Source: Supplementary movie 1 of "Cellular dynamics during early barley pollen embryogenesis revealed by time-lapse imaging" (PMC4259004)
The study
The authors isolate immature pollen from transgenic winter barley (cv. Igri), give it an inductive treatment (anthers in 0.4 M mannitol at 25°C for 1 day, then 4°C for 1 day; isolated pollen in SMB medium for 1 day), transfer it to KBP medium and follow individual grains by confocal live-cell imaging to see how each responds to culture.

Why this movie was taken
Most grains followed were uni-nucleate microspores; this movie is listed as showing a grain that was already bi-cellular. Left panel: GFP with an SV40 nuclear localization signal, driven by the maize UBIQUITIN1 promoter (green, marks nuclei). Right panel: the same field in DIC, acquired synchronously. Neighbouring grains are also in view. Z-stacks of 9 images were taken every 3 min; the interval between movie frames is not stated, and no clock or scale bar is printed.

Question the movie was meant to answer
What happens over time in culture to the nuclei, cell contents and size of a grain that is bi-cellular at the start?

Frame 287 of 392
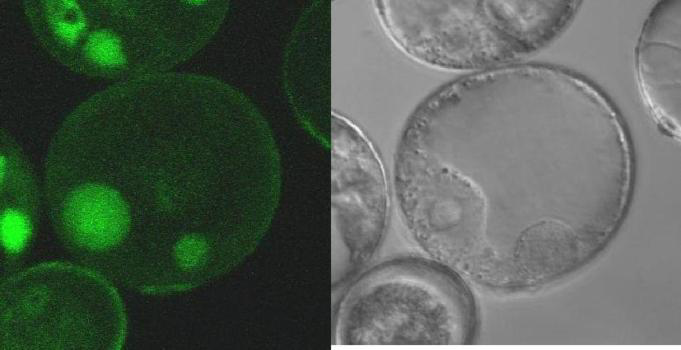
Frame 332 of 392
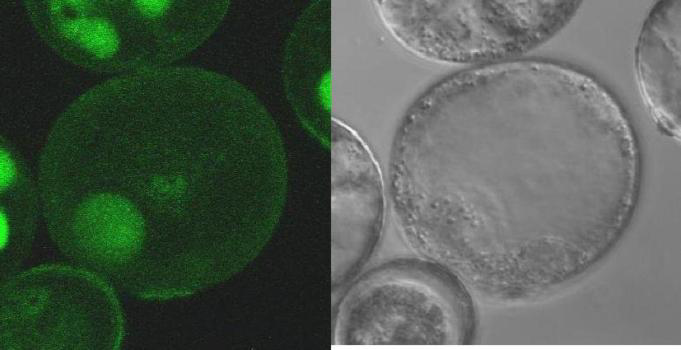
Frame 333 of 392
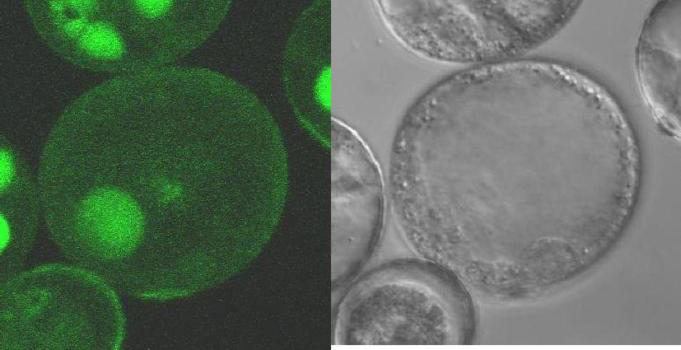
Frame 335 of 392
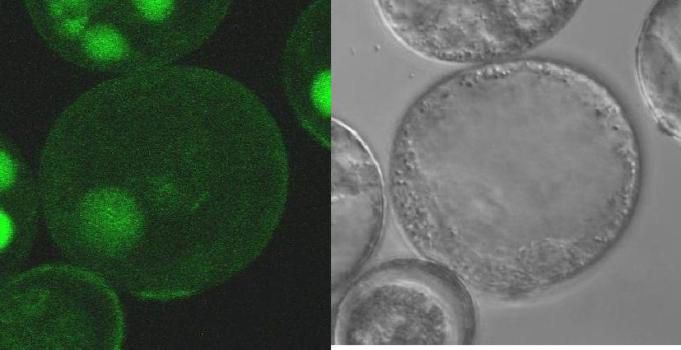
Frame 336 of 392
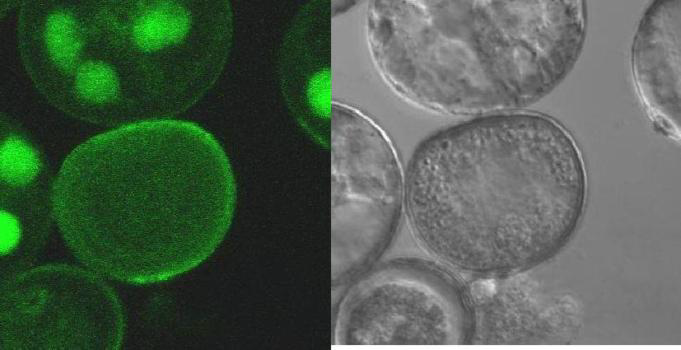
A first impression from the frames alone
The smaller nucleus loses NLS-GFP while its rounded granular body persists. Seen: a clear disc at 302–313 is blurred by 324 and a trace at 332, while the rounded DIC body keeps a visible border to about 333. Seen for contrast: probable mitotic nuclei in the upper and left neighbours lose signal in one frame step, become a broad cloud and re-form. Here there is no cloud and no daughters. Inference: the generative nucleus either leaves the imaged depth or selectively degenerates or leaks before the whole grain dies. Selective generative-cell loss would be a distinct fate for a bi-cellular grain in culture.

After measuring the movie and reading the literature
Smaller pollen nucleus fades just before grain dies
In the one two-celled barley pollen grain filmed, the green glow of the smaller nucleus drops by about four fifths within six movie frames, eight frames before the whole grain collapses, but the movie cannot show whether the nucleus failed or merely moved out of the imaged depth.

What cannot be settled comes first: the nine original z-planes are not available, and nothing marks membranes, chromatin or viability. The fade is seen; its cause is untested. It rests on one grain, the only bi-cellular one the authors filmed.

This grain swells and forms granules, and its small generative nucleus separates from the vegetative nucleus in a rounded body by the pore. For some eighty frames the small nucleus stays 54-94 grey levels above its surroundings. It then falls from 66 at frame 322 to 13 at 328 and stays near 11, a loss of about 83%, while the vegetative nucleus loses about 8%. Background, pore line and dead neighbour are steady, so gain, bleaching and a general refocus do not explain it. By eye the DIC body stays recognisable to about 333, flatter and more granular; my automatic check of its border failed. The grain collapses at 336.

Two explanations remain nearly level. The first, about 47%, is that the nucleus moved toward the end of the imaged depth. In one of four other movies opened, a nucleus sinks almost to background and comes back. In this movie the same small nucleus dimmed relative to its neighbour after about frame 162 and partly recovered by 240. The stack spans only 12-32 um, and Figure 4 shows a generative-like nucleus dim and later bright. Against this, the fade in movie 6 was roughly ten times slower, the earlier dimming never neared background and involved overlapping nuclei, and no focus step is seen at 322-328.

The second, about 44%, is true loss of nuclear GFP as the grain begins to die. Integrated signal is at first nearly kept while the peak falls, and in movie 3 one of two nuclei is also dimmer in the last frames before collapse. I first read movie 3 as a recovery; the frame-by-frame trace does not support that. A depth change would give a similar profile, and even a true loss could be the start of whole-grain death, not a separate fate. Mitosis is unlikely: no cloud or daughters form, unlike Figure 5.

The paper reports GFP loss and collapse for this grain and degeneration of generative-like cells in most type IV grains. It gives no order of nuclear loss in the text read. The picture of Supplementary figure 1, which shows this grain, was not available. What is left as possibly new is only that order, in one grain. I file it as a probable depth artefact by a narrow margin; planes 318-335 of the original stack would decide.

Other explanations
(a) Real loss or leak of NLS-GFP from the generative nucleus in the terminal decline, about 44%. FOR: drop outside the range of the previous 80 frames; steady references; body visible throughout; integrated excess 19.2, 17.2, 16.0 while the peak falls, then 5.7, as a leak into a small cell could give; body flattens; collapse 8 frames later; in movie 3 one of two nuclei is also dimmer (about 160 vs 200-219) in the last frames before collapse. AGAINST: blur by depth gives the same profile; no cell-sized plateau resolved; no marker; dimming with recovery exists elsewhere. Even if real, it may be the first sign of whole-grain death, not a separate fate.
(b) Generative mitosis cut short by death, about 4%. AGAINST: no cloud or daughters, unlike Fig. 5E; gradual, not one step.
(c) Bleaching, gain, display, repeated frames, about 2%. AGAINST: flat references; only 333 rescaled; no identical frames.
(d) Masking by the other nucleus or starch, about 3%. The nuclei are 79-119 px apart, so nuclear overlap is out; scattering by new granules is untested.

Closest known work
Nearest opened: PMC4259004 (the source; passages, Figs 4-5, supplement text). Same: same grain, GFP loss at death, and generative-like cell degeneration in type IV grains of the same culture. Left as new: only the order, small nucleus fading about 8-13 frames before collapse while the large one stays, in one grain. PMC11843592 (opened in passages): Brassica time-lapse; generative-like cells do not contribute to the embryo and more often divide slowly; no selective nuclear GFP loss in the passages read, no generative reporter. Not opened, listing only: PMC7648746 (Brassica live imaging), PMC5962754 (Arabidopsis e2f mutant, death from the bicellular stage), PMC9624016 (maize CMS-S collapse of bi-cellular pollen with nuclear fragmentation).

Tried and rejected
Gain, bleaching or refocus: no step in references. Edge sharpness falls with contrast, so it does not separate defocus from dimming. DIC border fit failed its control. Cell-sized GFP plateau: inconclusive. A faint spot at a fixed field position, tried as a depth indicator, is brighter in 322-332 than 302-321 (Mann-Whitney p 0.0002), but it was already rising and did not track the small nucleus in the plateau (r 0.09, p 0.48), and its nature is unknown: inconclusive. Corrected from my first draft: movie 3 was called fading with recovery; the nuclei cross at 262-266 and the later dim one stays dim (about 137-161), so it is not a recovery. The 173-174 drop was called a sudden effect of the jump with full recovery; it began earlier and recovery is partial. Frame interval of about 6 min, inferred from movie 6 and Fig. 5, is not used as a result.

